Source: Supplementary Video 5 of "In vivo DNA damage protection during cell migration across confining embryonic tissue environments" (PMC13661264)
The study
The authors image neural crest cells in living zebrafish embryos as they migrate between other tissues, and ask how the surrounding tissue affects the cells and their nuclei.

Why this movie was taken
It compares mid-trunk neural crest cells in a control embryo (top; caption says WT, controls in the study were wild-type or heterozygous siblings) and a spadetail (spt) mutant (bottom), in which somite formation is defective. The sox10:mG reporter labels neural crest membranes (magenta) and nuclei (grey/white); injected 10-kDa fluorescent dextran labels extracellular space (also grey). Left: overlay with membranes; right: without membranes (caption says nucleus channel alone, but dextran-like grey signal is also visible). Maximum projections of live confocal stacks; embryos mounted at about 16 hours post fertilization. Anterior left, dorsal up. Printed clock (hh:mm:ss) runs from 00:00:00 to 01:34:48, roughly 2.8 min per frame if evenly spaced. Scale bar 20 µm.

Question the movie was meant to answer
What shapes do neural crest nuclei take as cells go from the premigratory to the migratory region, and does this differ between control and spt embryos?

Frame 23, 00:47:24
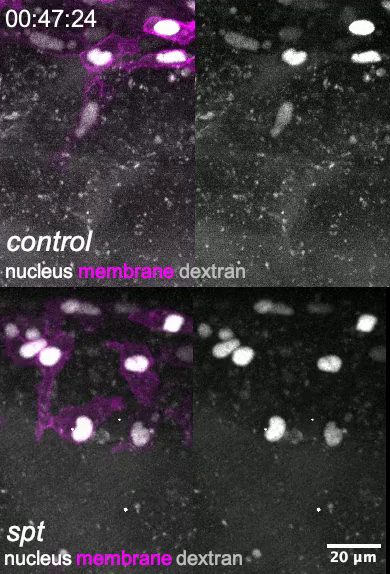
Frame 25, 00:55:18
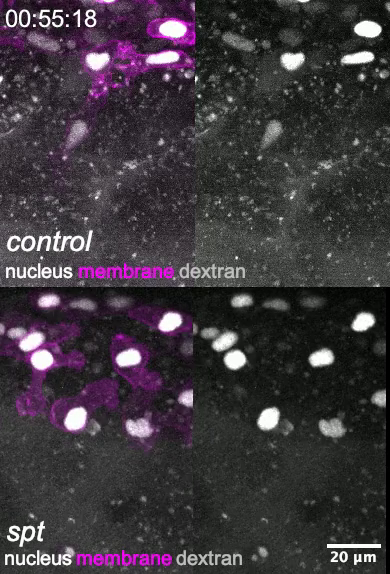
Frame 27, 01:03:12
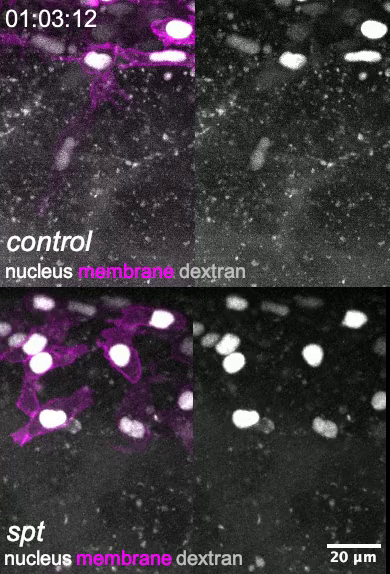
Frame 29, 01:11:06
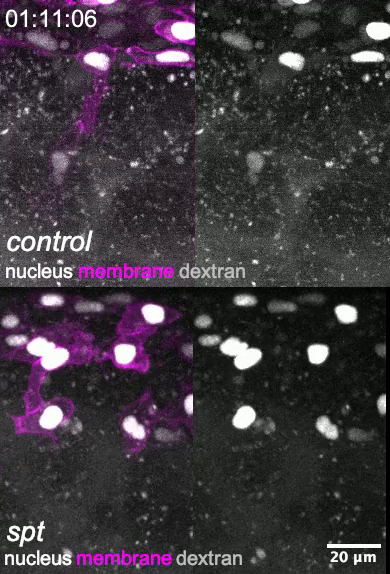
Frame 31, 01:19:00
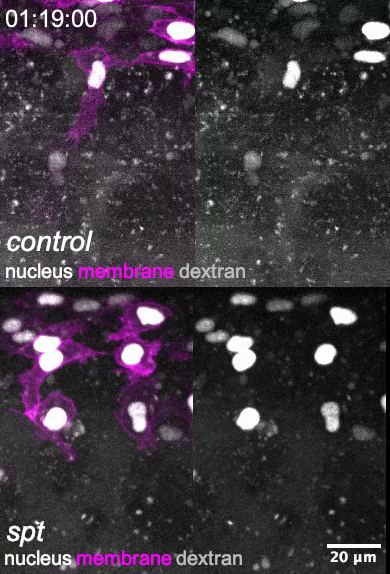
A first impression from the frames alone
A control nucleus becomes a thin anteroposterior bar without entering the medial path. The nucleus is a compact, notched oval up to about 00:43. By about 00:51-01:03 it becomes a smooth bar, very roughly 13 by 4-5 µm by eye, and stays elongated. This is close to the roughly 3:1 elongation of the control rod in the path, but at right angles to it. The cell keeps a long membrane link to the notched cell during this time. High elongation therefore need not report squeezing between neural tube and somite. Tension along the premigratory row, or flattening against the dorsal neural tube, could also produce it. The path may mainly reorient an elongation that cells can already make. A length-to-width score that ignores angle would miss this.

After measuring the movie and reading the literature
A nucleus stretches briefly before its cell migrates
In one normal zebrafish embryo, one neural crest nucleus that had not yet moved under the somite stretched along the head-to-tail axis into a bar over three times longer than wide, then relaxed within about 30 minutes, so a long nucleus alone does not prove squeezing under the somite; what stretched it is untested.

Two needed tests could not be run: a 3D reconstruction and cutting the membrane link. The shape change is therefore seen; its cause is not.

In one control embryo, one neural crest nucleus in the row above the somites, posterior to the notched cell, turns into an anteroposterior bar. Length grows from 9.1 to 13.8 um and width falls from 5.3 to 3.7 um; aspect ratio goes from 1.7 at frame 17 to 3.65 at frame 26 and 2.0 at frame 35. Other segmentations agree. Area does not drop, so it is not a disc merely turning edge-on, nor saturation, and it does not divide. The ratio is above 2.9 for only about 20 minutes. It is 1 of 3 bright premigratory nuclei here. Of two nuclei in the path, one reaches 2.9-3.0 at 64-68 degrees and the other only 2.4.

The reader's inference stands in weak form: a high length-to-width ratio alone does not show that a nucleus is under the somite. Stretching along the row is not favoured. The nuclei are closest near the peak, by gap and by centre distance, though the gap measure is partly circular and they were nearly as close at frames 12-13 without a bar. Active pulling remains possible. The sequence begins with a small lobe at the front; the front tip advances, membrane signal between the cells peaks at frames 25-27, and the tip then retreats. I infer that the nucleus followed its own cell's process in a flat space. The link is still continuous at frame 32, so withdrawal on contact is weakly supported, and cell height gave no correlation.

Repeats are few: a sustained dim elongated nucleus here and one inspected transient case in Movie 3, where 11 of 739 detections exceed 2.6. Movie 2 has 0 of 614 and the spt half 0 of 83, each a single movie.

The paper calls premigratory nuclei relatively circular and their deformations subtle, while measuring them. In the review file the authors attribute irregular premigratory shape to moderate confinement in height between epidermis and neural tube, so the flattening idea is theirs. That nuclei follow moving cell boundaries is established elsewhere, as is contact behaviour of trunk crest. What remains new is one reversible bar and its angle. One cell does not challenge comparisons paired before and after entry. Measuring 3D shape and angle across premigratory cells would decide whether it matters.

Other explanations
1. Height confinement between overlying epithelium and neural tube, the authors' own explanation for irregular premigratory nuclei: 0.25 as sole cause. For: flat site; dorsal nuclei are mostly AP ovals; the second dim nucleus is elongated for a long time. Against: a static slot does not by itself explain a 20-min pulse. It probably supplies a baseline.
2. Tension through the link to the notched cell: 0.12. For: membrane signal between the cells is brightest at peak AR, and active pulling at the contact is not excluded. Against stretching: the nuclei are closest near the peak. The gap correlation (rho -0.66) is partly circular, because the gap ends at the bar's own tip, and frames are autocorrelated. The non-circular centre-to-centre x-distance (a check table) is 32.4 um at frame 17, 24.5 and 25.2 at frames 25-26, 28.1 at frame 30 and 33.9 at frame 35, same sign.
3. 3D tilt or rotation: 0.08. A constant disc seen edge-on is excluded by lengthening without area loss; a triaxial nucleus rotating about two axes is not. Needs the z-stack, which is unavailable.
4. Partial entry over the dorsal somite edge: 0.03. The bar lies just above the speckled boundary and is not seen to descend.
5. Mitosis, overlap or saturation: about 0.02 together.

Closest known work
Nearest: PMC13661264 (source, opened): same cells and reporter; reports premigratory shape and subtle events, and explains them by height confinement in the review file. Left as new: one reversible AP bar with AR 3.65 and its angle.
PMC8730821 (opened, passages): moving cell boundaries and protrusions shape and elongate nuclei, without needing pores. Same principle; different cells, mostly culture and modelling.
PMC4893160 (opened, passages): sox10:mG trunk crest; a motile premigratory pool, with contacts suggesting contact inhibition of locomotion. Supplies behaviour; no nuclear shape result in the passages read.
PMC4552721, PMC3877381 (not opened, abstracts only): neural crest contact inhibition and protrusion collapse.

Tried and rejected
Saturation growth, mitosis, overlap and a simple disc seen edge-on were tested and rejected. Link stretching was tested by internuclear gap (wrong sign, but partly circular) and rechecked by centre distance (same sign). Cell height from the membrane channel failed after frame 26. Movie 8 hits were dropped because they lie beside a cropped border and may be merged or clipped. The spt absence is one embryo with 83 detections and is no evidence of a genotype difference. Not runnable: 3D reconstruction and laser cutting of the link.

